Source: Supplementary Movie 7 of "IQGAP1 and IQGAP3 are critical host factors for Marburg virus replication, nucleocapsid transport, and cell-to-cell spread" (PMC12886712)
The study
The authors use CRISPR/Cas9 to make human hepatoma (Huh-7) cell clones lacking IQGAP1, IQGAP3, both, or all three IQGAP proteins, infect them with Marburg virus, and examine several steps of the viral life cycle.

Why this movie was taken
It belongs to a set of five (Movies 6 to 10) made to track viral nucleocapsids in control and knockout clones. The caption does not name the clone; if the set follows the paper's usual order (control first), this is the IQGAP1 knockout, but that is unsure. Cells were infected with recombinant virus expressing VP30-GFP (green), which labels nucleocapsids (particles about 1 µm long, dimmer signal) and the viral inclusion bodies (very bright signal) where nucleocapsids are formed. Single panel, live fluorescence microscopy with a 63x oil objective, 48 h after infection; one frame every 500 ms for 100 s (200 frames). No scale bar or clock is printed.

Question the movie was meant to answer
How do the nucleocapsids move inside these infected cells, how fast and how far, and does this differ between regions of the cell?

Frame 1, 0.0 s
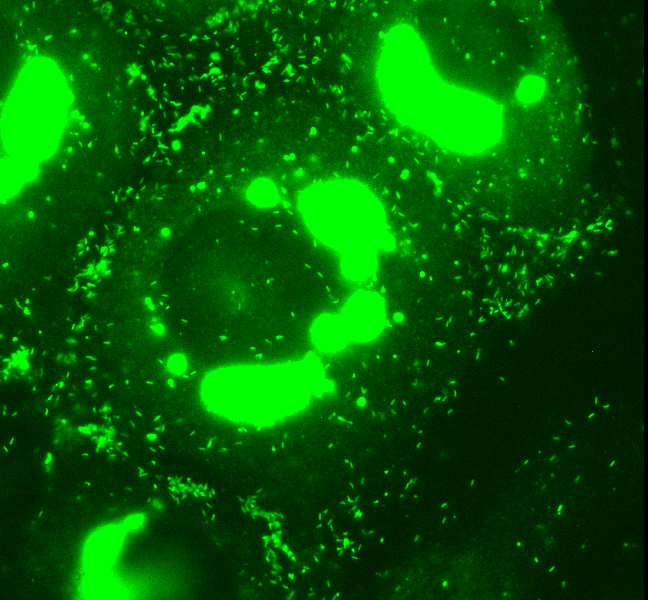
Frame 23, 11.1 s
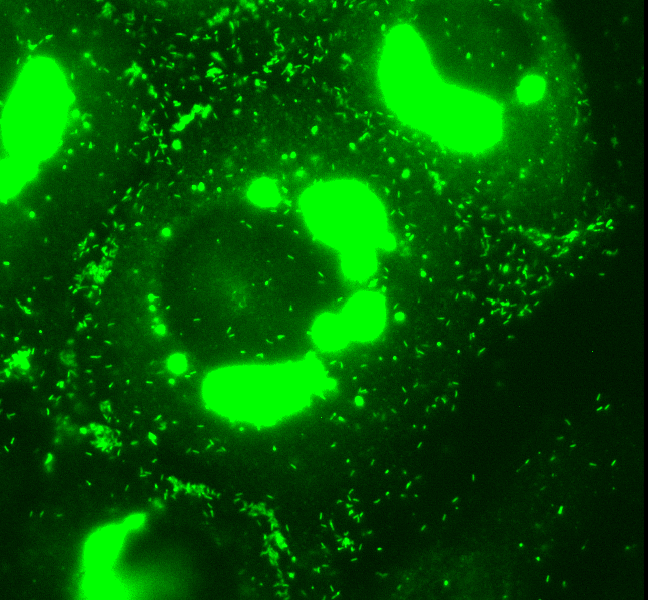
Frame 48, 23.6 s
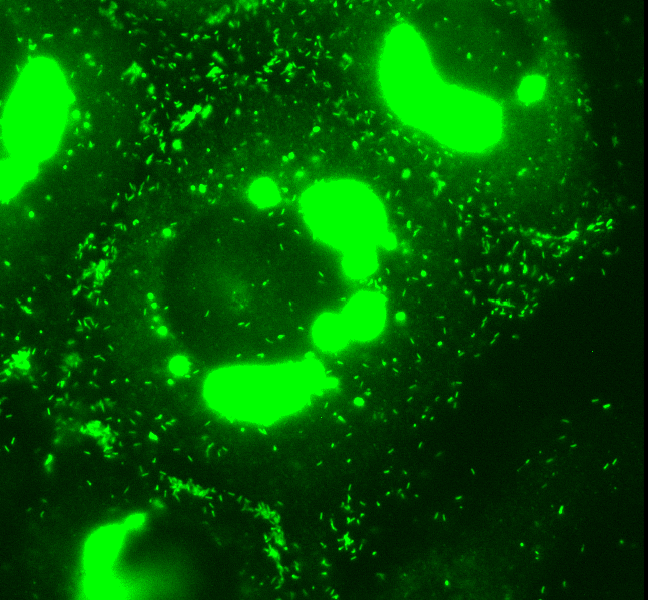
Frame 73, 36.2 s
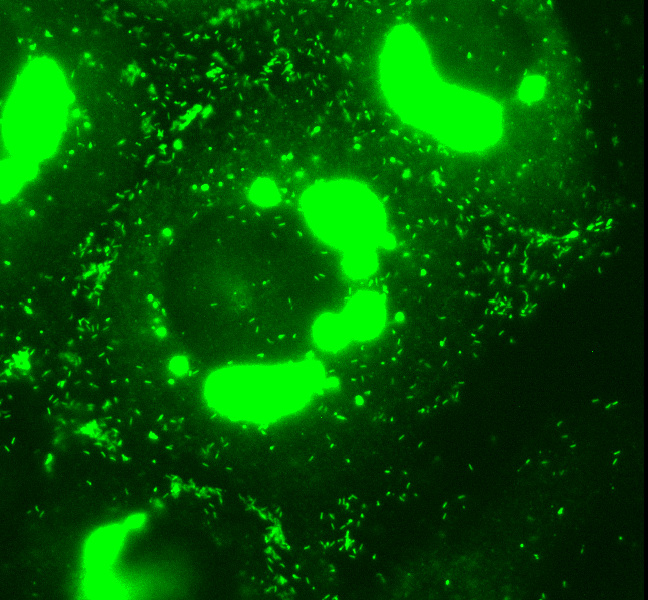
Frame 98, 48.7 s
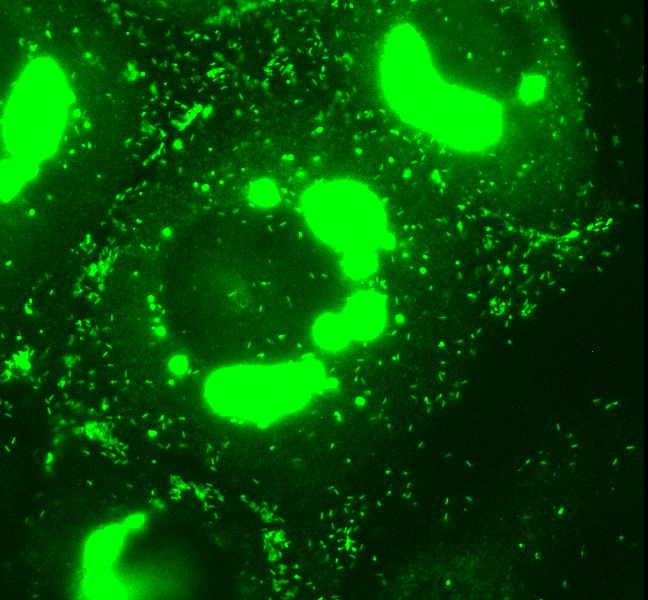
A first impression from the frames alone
Crowded rods in a border-following arc behave like a fluid file: they part, rejoin and thin, but do not disperse. Seen: the arc opens a gap at about 46-51 s, closes by about 55 s and parts again at 100 s; its upper strand becomes a longer, thinner file from about 86 s. Rods change pose within half a second yet stay in the band. Established: VP30 is part of the nucleocapsid and so is also present inside released virions. Inference: a narrow fluid-filled cleft between two cells holding budded virions would give fast motion sideways or in orientation, sliding along the border and no escape. Cytoplasmic nucleocapsids held under cortical actin are the main alternative. This differs from the round clusters because confinement here is to a line or sheet.

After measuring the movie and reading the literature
Virus rods jostle along a cell border
In one movie, along the apparent border between two Marburg-virus-infected cells, a narrow band of virus rods reshuffles within half a second yet stays in place; the source paper already points an arrow at this band and leaves the cause open.

The decisive tests (membrane or surface-glycoprotein label, actin inhibition, focus steps) cannot be run on this movie, so the cause is untested. What is seen is one arc in one field.

Most rods in these cells are nearly still or glide smoothly. In the arc that wraps the lower neighbour they jostle: in 3 of 3 segments the local pattern keeps only 0.57-0.80 of its correlation after half a second, against 0.96-0.99 in six comparison regions; space-time correlation agrees. Drift is under 2 pixels and corrected, and neighbours are steady in the same frames, so this is not drift, focus or bleaching.

The band stays put: 83-90% of local rod signal lies in it at start and end. The rest of the first description weakens. The arc is fragmented in every frame and breaks come and go; the upper strand does not lengthen; signal falls by 15-20% against 7% frame-wide. Motion along exceeds motion across only at longer lags, as any narrow band would give, and linking in the crowd is close to a shuffled null. Nor is jostling a property of lines: two round clusters jostle (0.71, 0.87) and another line of rods does not (0.99).

Peripheral jostling is clear in 2 of 4 other movies, 9 and 6, and weak in 8 and 10; only Movie 9 has a line. Movie 6 is presumed to be the control, so the behaviour is probably not specific to IQGAP1 loss.

The source paper already has it. Fig. 4A's IQGAP1KO panel matches this field, with an arrow on this arc. The text describes fast peripheral rods with minimal net displacement, suggests unanchored filopodia or microspikes, and calls the mechanism unclear.

Three readings survive. Rods outside the cytoplasm (0.45; a fluid cleft of budded virions 0.25): at least one gliding track passes the outer edge without joining, and EM in Huh-7 cells shows tethered buds and free virions; but no dark cleft is resolved and free virions should escape. Waving protrusions (0.3): supported by Fig. 1, but no swinging stems are seen. A loose cytoplasmic pocket (0.22): peripheral accumulation after IQGAP1 depletion is published. Step correlation does not separate them: the arc's -0.14 is matched by a control's -0.15.

What is left is a caution for this arc: VP30-GFP alone does not tell a nucleocapsid from a virion, and speeds linked in such crowds may be unreliable.

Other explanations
1) Rods inside waving filopodia or microspikes not anchored to the substrate (the authors' suggestion): 0.3. For: minimal net displacement; peripheral position; Fig. 1D,F shows nucleocapsids in protrusions contacting neighbours. Against: no fixed bases or swinging stems seen, though 0.5 s sampling and lack of a membrane label limit this. Untested.
2) Cytoplasmic rods in a cortex-poor or watery pocket, or held under cortical actin: 0.22. For: PMC4199773 reports peripheral nucleocapsid accumulation after IQGAP1 depletion; round jostling clusters occur in the same cell. Against: jostling patches also in the presumed control. Untested.
3) Drift, focus flicker or crowding artefact for the jostling: 0.03 (neighbours steady). For specific speeds in the crowd, artefact is likely.

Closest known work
Nearest: PMC12886712 (source, opened): the same arc, arrowed, fast with minimal net displacement, cause open. Left as new: only the half-second reshuffling measurement, the shuffled-null caution, and the untested extracellular reading. PMC4199773 (opened, passages): peripheral nucleocapsid accumulation with IQGAP1 or Tsg101 depletion; tethered buds and free virions in Huh-7; no jostling band in passages read. PMC12428937 (opened, passages): live MARV nucleocapsid exchange between adherent Huh-7 cells; transfer, not confinement. PMC2861712 (opened, passages): EM of budding and released virions, static. PMC12607913 (opened, passages): actin-dependent long-range transport. PMC3217011 (opened, passages): structure. PMC7407605, PMC6923871: search hits, not opened.

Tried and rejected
Automated gap detection: the break test contradicted frames judged by eye. Single-rod MSD and anisotropy inside the arc: linking near a shuffled null and dependent on link radius. Step autocorrelation as a sign of tethering: also negative in controls. Background haze across the arc to find a cleft: none resolvable. Movie 5 as actin control: one tracked particle, wrong scale. 'Line versus round cluster' as a kinetic distinction: not supported. First centreline script failed.

